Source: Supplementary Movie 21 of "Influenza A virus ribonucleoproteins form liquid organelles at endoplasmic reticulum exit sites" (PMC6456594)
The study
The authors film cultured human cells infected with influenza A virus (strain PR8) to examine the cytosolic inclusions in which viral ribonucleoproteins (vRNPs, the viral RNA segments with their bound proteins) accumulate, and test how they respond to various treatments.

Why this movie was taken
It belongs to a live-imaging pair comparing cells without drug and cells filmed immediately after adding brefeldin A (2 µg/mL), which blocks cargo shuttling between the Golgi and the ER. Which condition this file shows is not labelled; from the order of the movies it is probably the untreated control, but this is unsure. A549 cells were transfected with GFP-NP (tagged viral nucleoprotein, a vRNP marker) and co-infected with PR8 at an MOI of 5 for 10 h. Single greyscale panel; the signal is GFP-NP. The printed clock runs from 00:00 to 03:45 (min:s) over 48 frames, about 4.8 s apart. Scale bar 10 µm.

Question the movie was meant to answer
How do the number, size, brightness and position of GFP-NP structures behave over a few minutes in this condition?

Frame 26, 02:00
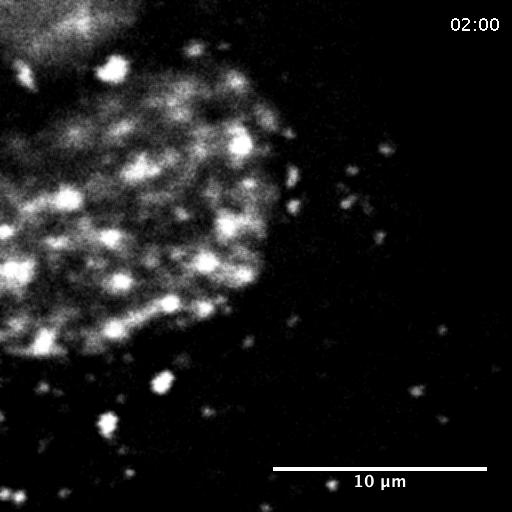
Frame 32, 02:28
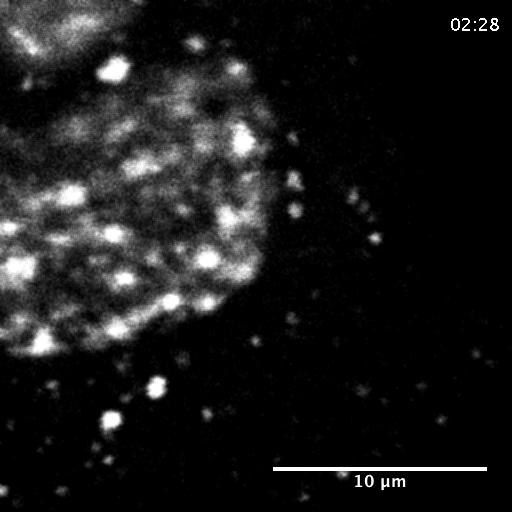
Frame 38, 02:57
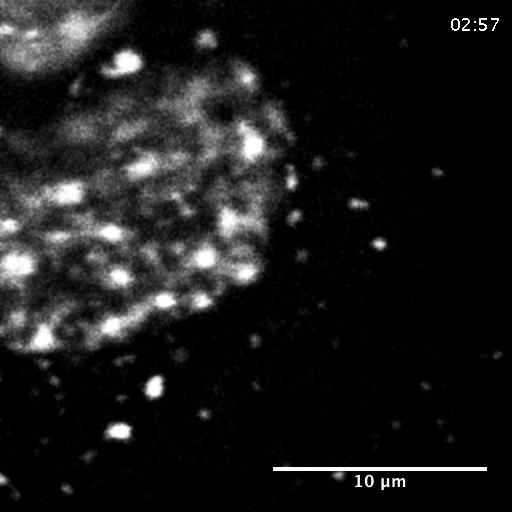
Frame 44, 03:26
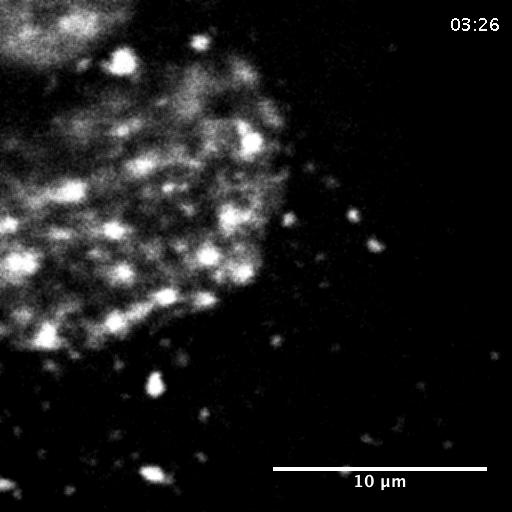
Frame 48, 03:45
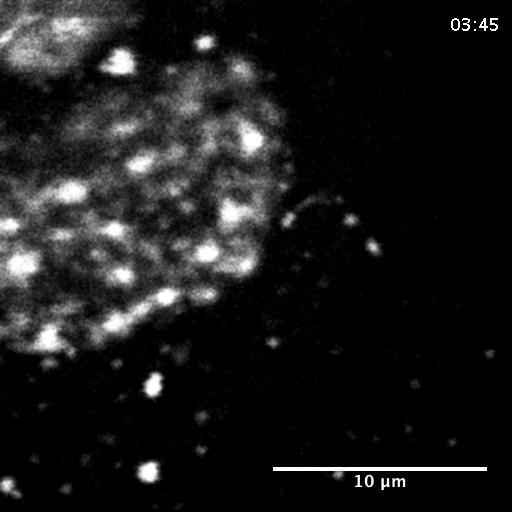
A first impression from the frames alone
A parked large vRNP inclusion is suddenly carried, stretches along its path, then rounds up within seconds of stopping. Seen: the inclusion stays almost in place for about 3 min, elongates by 02:57, and has run away from the nucleus by 03:12 with a thin tip ahead of it. It then moves roughly parallel to the nuclear edge (net about 2.5 µm) and is compact to nearly round by 03:36-03:45. Its near neighbour stays put, so this is not a whole-cell or stage shift. Known: these inclusions are described as liquid-like and associated with Rab11 membranes. Inference: motor force on attached membrane stretches the droplet, and relaxation after the pull gives a natural, unperturbed rheology measurement. The leading tip suggests force applied at one point rather than passive drift. A body turning end-on would also look round.

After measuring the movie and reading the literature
Moving flu inclusion elongates, then becomes round
In one flu-infected cell, one large cluster of viral genome material that had stayed put for three minutes moved about 3 micrometres, looked longer and thinner while moving, and was nearly round about ten seconds after stopping; this was seen once, and the film does not show that it was stretched along its path or what moved it.

Two tests went against the reader's model or could not be run. The long axis is not significantly aligned with the motion (p 0.25; weighted 0.11). Movies 22 and 24, the two that could show it by measurement, show no significant elongation with speed. Motors and 3D orientation cannot be tested here.

Influenza genome segments gather in soft cytoplasmic inclusions containing Rab11 membranes. The finding concerns one inclusion in one cell. It moved 0.30 µm net in 37 frames, then 2.87 µm net over a 4.9 µm path in about 50 s, with a partial reversal, while its neighbour stayed put. Plain medium was added at the start, so this is the untreated control.

The shape change is seen. Aspect ratio had a parked median of 1.30 and 95th percentile of 1.42. All eight run frames, 38 to 45, exceed that; six of eight exceed the parked maximum of 1.49. At the lowest and highest thresholds seven of eight exceed the 95th percentile. It then fell to 1.33, 1.14 and 1.11, within about 10 s of nearly stopping. Area was roughly kept, and the final narrow axis exceeded that of the run. This argues against a rod turning end-on, not against a flattened body turning. The static neighbour is itself elongated and variable, so elongation alone does not imply a pull. Steady scan smear would be only about 0.06 µm.

'Along its path' is not shown. The first two elongated frames lie nearly across the motion; frames 41, 42 and 44 match it. The tip at frame 41 is dim and may be a separate spot. Faint spots lie close at frames 42-44. Relative signal ends slightly higher, but part of that rise precedes them, so absorption is only possible.

Movie 24 gives weak axis alignment (p 0.045) without extra elongation. In Movie 25 the authors' marked body looks drawn out along its path by eye, though my tracker missed it. Neither the DMSO nor the nocodazole movie has fast steps.

The nearest paper is the source. It prints this event in Fig 6e without comment and reports deformability, return to roundness after fusion or fission, and long-distance travel. Later work links inclusion shape and mobility to microtubules and measures aspect ratio and material properties. What is left is one example. I commit to a soft lobed cluster, intermittently carried and rearranging (55%, this event only). Pull-and-release is possible (15%), and one event at 4.8 s cannot provide rheology.

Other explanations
(1) Droplet stretched by a point pull, relaxing by surface tension (the reader's model), about 15%: for, frames 41, 42, 44 and the tips; against, frames 38, 39 and 43, non-significant alignment, no repeat by measurement in Movies 22 and 24. (2) Rigid body turning, about 20%: a simple prolate turning end-on is disfavoured because area did not fall and the final axes (0.80-0.96 µm) exceed the run's minor axis; a flattened or triaxial body, edge-on then face-on, is not excluded. The test (3D imaging) cannot be run here. (3) Scan smear, under 3%: about 0.06 µm at the largest step if motion was steady (assumes one scan per frame); frame 45 is elongated when nearly stopped; a faster burst could smear more. (4) Focus change, a few percent: area and summed signal are roughly held. (5) Stage or cell shift: excluded by the neighbour. The remainder is unassigned.

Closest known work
Nearest: PMC6456594 (source, opened): same cells and tag; deformability, rounding after fusion/fission, long-distance travel. What is left as new is only a single example of elongation during a carry followed by rounding after the stop, not a measured rule. PMC10154025 (opened by passage): inclusion aspect ratio, tracking and material properties; nocodazole used to reduce 'highly stochastic motion'; no shape change during a carry in passages read. PMC10695400 (opened by passage): ATG9A loss makes inclusions tubular and more mobile, nocodazole rounds and immobilises them; population level, knockdown. PMC6946661 (opened by passage): light-sheet tracking of Rab11A and vRNP, stalls, fusion/fission; a smaller nocodazole effect on PA-GFP motion, which speaks against assuming microtubules; no shape. PMC5498545 (opened by passage): rabies Negri bodies deform reversibly when crossed by vesicles. PMC3120830 (not opened, abstract only): vRNP puncta move intermittently in both directions along microtubules.

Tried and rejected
Stage shift (neighbour static). Duplicated frames (none). Simple prolate end-on turn (disfavoured). Steady scan smear (too small). Path alignment (not significant: permutation p 0.25 and 0.11; against uniform angles p 0.18). Speed-shape link in this movie: Spearman rho 0.28, p 0.06 with the arriving step, rho 0.06, p 0.69 with the departing step. Pooled p 0.009 comes from 10 fast steps, largely this one event, and is not independent. Movies 22 and 24: no significant link. Movie 25: tracker found no fast windows and missed the marked run, and my first crop missed the box, replaced by a check. Microtubule dependence: not testable, since DMSO Movie 7 has no fast steps either. 3D orientation: not testable.

